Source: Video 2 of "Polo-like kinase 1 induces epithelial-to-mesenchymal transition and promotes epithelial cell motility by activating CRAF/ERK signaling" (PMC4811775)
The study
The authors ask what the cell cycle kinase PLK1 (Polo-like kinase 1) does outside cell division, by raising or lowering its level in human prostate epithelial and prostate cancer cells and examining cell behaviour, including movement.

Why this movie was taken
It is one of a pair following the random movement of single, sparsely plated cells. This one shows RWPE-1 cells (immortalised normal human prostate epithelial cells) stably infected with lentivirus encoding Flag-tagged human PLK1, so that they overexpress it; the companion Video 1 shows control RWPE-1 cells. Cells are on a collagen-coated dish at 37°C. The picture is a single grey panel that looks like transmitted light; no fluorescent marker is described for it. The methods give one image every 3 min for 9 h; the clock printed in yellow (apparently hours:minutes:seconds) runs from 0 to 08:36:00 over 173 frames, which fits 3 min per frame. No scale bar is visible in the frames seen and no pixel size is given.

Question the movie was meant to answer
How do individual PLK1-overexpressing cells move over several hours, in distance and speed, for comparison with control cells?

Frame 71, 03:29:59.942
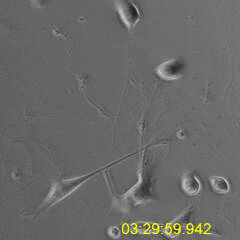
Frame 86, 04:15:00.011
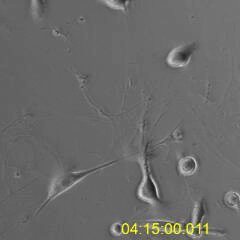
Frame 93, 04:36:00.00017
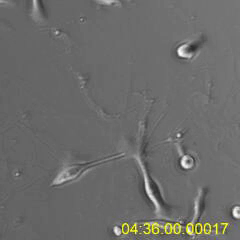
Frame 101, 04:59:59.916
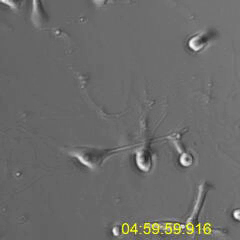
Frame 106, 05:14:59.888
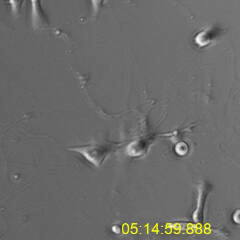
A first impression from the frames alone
Three cells in succession travel the same corridor toward the same abandoned fragment. Seen: the nearer small cell moves from beside its neighbour up to the fragment (about 03:30 to 05:30). The lower cell plants its foot in the same corridor by about 05:00, releases its rear, and advances to the same fragment by about 08:06. A third round cell then moves onto ground the lower cell has just left (06:36 to 08:36), along its trailing fibre. The notes treat these as separate episodes. Together they suggest that sparse cells are not moving fully at random, because ground used by one cell may recruit the next. Established: epithelial cells can leave matrix and membrane on their path and can prefer ground already covered. Inference: PLK1-high cells with weak grip may depend more on such conditioned tracks. If so, tracks analysed as independent random walks would be correlated. Collagen alignment or a shared soluble cue are rival explanations.

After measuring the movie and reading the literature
Two cells follow threads left by others
In one field of PLK1-overexpressing prostate cells, two of two cells that came up behind another moved along the thin thread trailing from it, but over the whole field cells did not clearly prefer used ground, and following of this kind is already known in other cells.

One cell leaves a thread as it crawls away, and in this field two of two cells coming up behind moved along such a thread. Whether the thread steered them is untested. The decisive tests (cutting the thread, staining it, blind counts over many fields) cannot be run on this movie, and the one general test that could be run does not support a field-wide rule.

That test asked whether cells entered ground occupied an hour earlier more readily than fresh ground beside them. In the PLK1 movie the ratio was 1.23 (1.00-1.56), scarcely above the value with mirrored history (1.14). In the control it was 2.02, because those cells wobble over their own ground; so the test can detect reuse. The reader's wider idea, that used ground recruits cells and PLK1 cells depend on it, is therefore not supported here.

The local event is real. Cell A moves up the lane over frames 65-137, B follows from frame 113 within about 5 px of A's path, and C enters from about frame 144. Two corrections: B already touches A's rear by frames 62-68, and C never reaches the fragment, so two of three cells do. B arrives within minutes of A snapping off it. Compared with all rotated headings, 1-2% match B's path and 2-3% match C's; compared only with upward headings, 3-4% and 7-9%. A common source with free space above thus remains a serious rival.

What favours the thread is what the pictures show. The lane is blank before A; later a thread joins A's rear to B's tip, then B's rear to C's process. B's thread slides about 7 px sideways, so that one is a stretched strand, not a fixed stripe; A's moved too little to say. By eye and not blind, 4 of 9 cells in the field move along another cell's thread.

The source paper plots 30 tracks per group from a common origin with distance and velocity; Figures 1, 1 supplement 3 and 2 show no threads or following discussed. I saw nothing that questions its speed result.

The behaviour is known: MCF10CA breast cells follow hyaluronan and vesicle trails, HT1080 cells exosome trails, MDA-MB-231 cells fibroblast tracks. What is left is a small example in a prostate line, with one moving thread between leader and follower. It is a modest new case of a known kind.

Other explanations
(1) Shared source and free space without guidance, about 35%. For: all three come from the lower right and head upward; narrowing the null to upward headings weakens B to 3-4% and C to 7-9%; whole-field reuse not clear. Against: protrusions lie on the thread itself.
(2) Deposited matrix, hyaluronan or vesicles as the main cue, about 10%. For: known elsewhere, and fibronectin rises with PLK1 in the source paper. Against: B's visible thread moves sideways; no stain.
(3) Collagen alignment or scratch, under 5%: lane blank before A, visible scratches run elsewhere.
(4) Fragment as attractant, under 5% as the sole cause: A, B and the long cell's process touch it, C does not arrive.
(5) Drift or repeated frames: rejected.

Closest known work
Nearest: PMC9091308 (opened in passages): aggressive MCF10CA breast cells leave hyaluronan and vesicle trails that followers use, more than normal MCF10A. Same: leader-follower use of rear leavings in a transformed human epithelial line. Differs: breast, trail identified, tested by removal. 
PMC7190671 (opened in passages): HT1080 cells in 2D move along exosome trails linked to retraction fibres; 186 cells, 31 movies. 
PMC10431708 (opened in passages): fibroblast retraction-fibre tracks guide MDA-MB-231 cells. 
PMC8257581 (opened in passages): MDCK, Caco2 and RPE1 guided by matrix footprints. 
PMC10865702 (search opening only): PLK1 and migration through RhoGDI1. 
Left as new: only the prostate PLK1 setting and one thread seen to move while linking leader to follower.

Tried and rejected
Whole-field reuse test: no clear preference in the PLK1 movie (1.23; mirrored 1.14), stronger in control (2.02); the general claim that used ground recruits cells is dropped. Rotation null narrowed to upward headings: weaker for both followers. Drift by whole-frame correlation: driven by moving cells, replaced by a fixed speck. Automatic fragment position wanders by several px and jumps to the cell after f166. Automatic tracks break; rough only. 'Weak grip': not testable.

